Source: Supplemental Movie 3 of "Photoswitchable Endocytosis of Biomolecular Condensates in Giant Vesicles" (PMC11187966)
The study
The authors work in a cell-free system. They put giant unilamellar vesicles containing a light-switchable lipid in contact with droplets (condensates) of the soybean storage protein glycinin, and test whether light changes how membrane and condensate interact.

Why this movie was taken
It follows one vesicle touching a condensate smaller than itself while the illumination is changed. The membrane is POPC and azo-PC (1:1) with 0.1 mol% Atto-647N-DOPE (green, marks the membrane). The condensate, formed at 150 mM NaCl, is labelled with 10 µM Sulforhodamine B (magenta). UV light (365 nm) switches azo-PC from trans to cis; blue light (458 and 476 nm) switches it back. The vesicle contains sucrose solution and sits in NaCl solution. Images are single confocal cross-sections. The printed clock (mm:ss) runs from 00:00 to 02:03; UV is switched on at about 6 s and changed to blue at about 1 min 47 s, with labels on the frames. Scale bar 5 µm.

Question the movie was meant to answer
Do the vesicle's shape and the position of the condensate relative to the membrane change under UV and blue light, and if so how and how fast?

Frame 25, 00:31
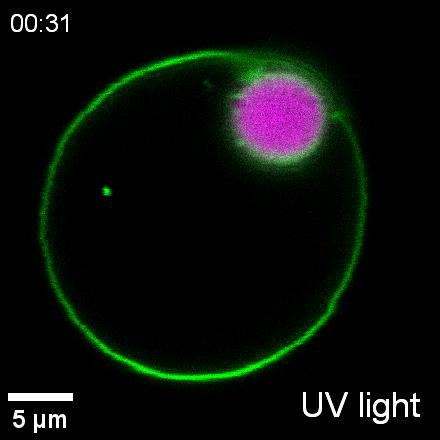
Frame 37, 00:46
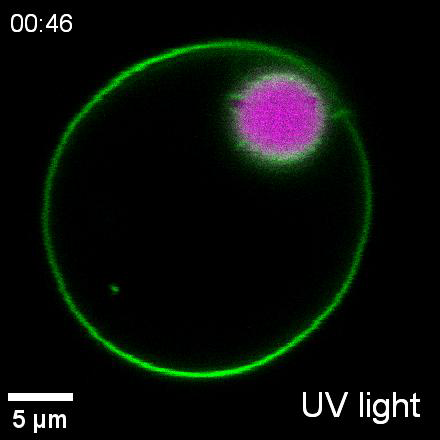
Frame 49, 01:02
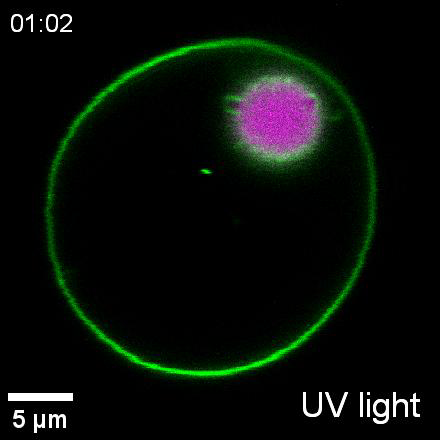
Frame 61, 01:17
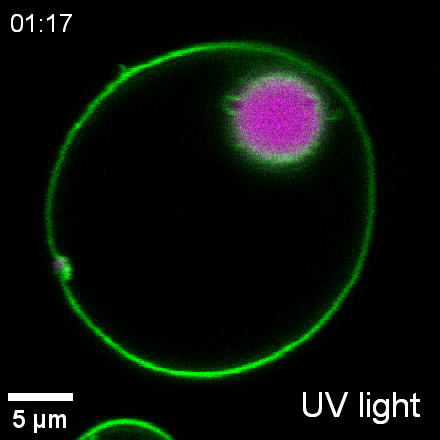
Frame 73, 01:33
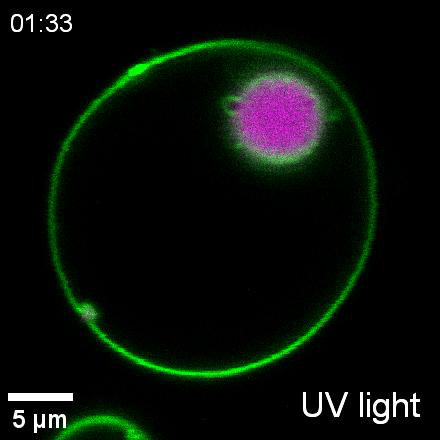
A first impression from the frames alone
A hairpin-like membrane pouch grows from the wrapped condensate, with dim protein signal at its base. Seen: one spike appears around 00:24, is paired with a second parallel one by about 00:51, and by about 01:33 the two look joined at the tip. The magenta signal between their bases is darker and lacks the pale lipid rim. They stay at the same site on the droplet. Inference: this may be one pouch or wide tube of the wrapping membrane, about 1 µm across, pushing into the lumen and perhaps drawing condensate into its base. The notes call them fixed tubes or folds but do not describe the pairing, closure or dim content. It could show where spare area goes once wrapping stalls.

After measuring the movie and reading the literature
Membrane loop beside a swallowed protein droplet
In one vesicle, a loop of membrane about one micrometre wide becomes visible on the side of a swallowed protein droplet under UV; it holds no detectable extra protein, and the paper's own 3D picture suggests, without proving, that it is one of several small membrane bodies clinging there.

The test that would settle this, a z-stack of the site over time, is not in the data; the cause of the loop is untested, and everything below rests on one loop in one vesicle.

Under UV the vesicle swallows the glycinin condensate, and on the droplet's lumen-facing flank a small bright loop of membrane appears. It is real: in the membrane channel two arms enclose a dark gap, and their contrast rises from 10 grey levels (frames 14-19) to 60 (frames 60-82), against at most 8 elsewhere on the compared arc. It beats that arc in 70 of 73 frames, though not in the average of frames 11-13. The tip is bridged from about 00:55-01:00 and the first notch dates from about 00:16, both earlier than reported. The arms stay 1.1-1.2 um apart and reach outward by 0.3-0.6 um.

The protein part of the claim fails. At matched radius the condensate dye at the loop's base equals the neighbouring rim within about one angular standard deviation. Inside the loop it is 4-5 levels higher, no more than bleed-through from equally bright bare membrane. The dark look arises because the green rim is missing there.

Was it made by UV? A single slice cannot say. As the loop appeared, the condensate's in-plane radius shrank from 50 to 43 pixels and later recovered, so the section probably moved relative to the droplet; the authors warn about focus. Fig. S1b shows this vesicle in 3D: rounded membrane bodies at the left contact edge under blue light, and a stack of U-shaped rims on the same flank under UV. I therefore favour a section through one of these small bodies (about 55%). Against this, nothing is visible at that flank in this plane before UV, the blue-light stack may follow UV exposure, the loop lacks a rim at its base, and the arms brighten and lengthen after the radius settles. A true fold or blister of the wrapping membrane stays possible (about 35%).

After blue light a dye-positive bump appears about 15 degrees from the loop site, absent before UV; any link is unproven. None of five other movies shows a hairpin, though one is too coarse.

The paper prints the loop without comment (Fig. S1a) and assigns spare area to nanotubes. Micron-scale ruffles at glycinin-membrane interfaces with spare area are known (PMC10203268). What is left is the time course of one loop.

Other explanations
1. The wrapping membrane lifts off during UV into a solution-filled fold or blister, open at its base (first reader's core idea, without the protein). About 35%. For: green rim missing at the base, brightening and 0.3-0.6 um lengthening that continue after frame 31, nothing seen there before UV in this plane, glycinin interfaces known to ruffle when area is spare. Against: fixed width, z-shift, bodies in the blue-light 3D image, no hairpin in 5 other movies. Test needed: z-stack over time; not available.
2. Pouch drawing condensate into its base, or a small wrapped satellite droplet. About 3%. For: +4-5 levels of dye in the loop; a dye-positive bump at about 150 degrees after release (144 at r 66 against 13 and 8 at two control angles, 56 at the loop's own angle, frames 91-96; absent in frames 1-8). Against: the excess is no larger than bleed-through; the bump is about 15 degrees away.
3. Two unrelated parallel tubes. About 5%. For: the arms appear one after the other. Against: tip bridged, in separate averages.
4. Registration, overlap, saturation or compression artefact. About 2%. For: a second notch lies on nearly the same rows, and block artefacts affect weak dye values. Against: the loop is in green alone, green is unsaturated, and it is seen in 70 of 73 frames.

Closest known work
Nearest: PMC10203268 (opened, passages read): glycinin-membrane interfaces with spare area ruffle into submicron-to-micron fingers and invaginations pointing either way. Same protein and spare-area cause; differs in lipid, in deflation rather than UV, and in partial wetting rather than a swallowed droplet.
PMC11187966 (source, opened, passages and figures read): same object printed in Fig. S1, spare area in tubes; time course and tip closure not described in what I read.
PMC11214096 (opened, passages read): nanotubes turn into double-membrane sheets at liquid interfaces inside vesicles; dextran/PEG system, flat sheets.
PMC6096984 (not opened, abstract opening only): light-triggered reversible area gain and budding in giant vesicles.
LEFT AS NEW: only the time course of one loop (growing contrast, tip bridged by about 01:00) on one wrapped condensate.

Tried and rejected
Dim protein at the base: rejected by radius-matched dye. Condensate-filled pouch: dye excess no larger than bleed-through. Noise: angular null beaten in 70 of 73 frames, but not in the frames 11-13 average. Late onset and 01:33 closure: notch by about 00:16, tip bridged by about 01:00. Widening: spacing slightly falls. Link between the post-release dye bump and the loop: about 15 degrees off, and seen only after a display or gain change that saturates the dye channel; left open. Recurrence: no hairpin in five other movies, with limited resolution. A first script failed on a missing module.

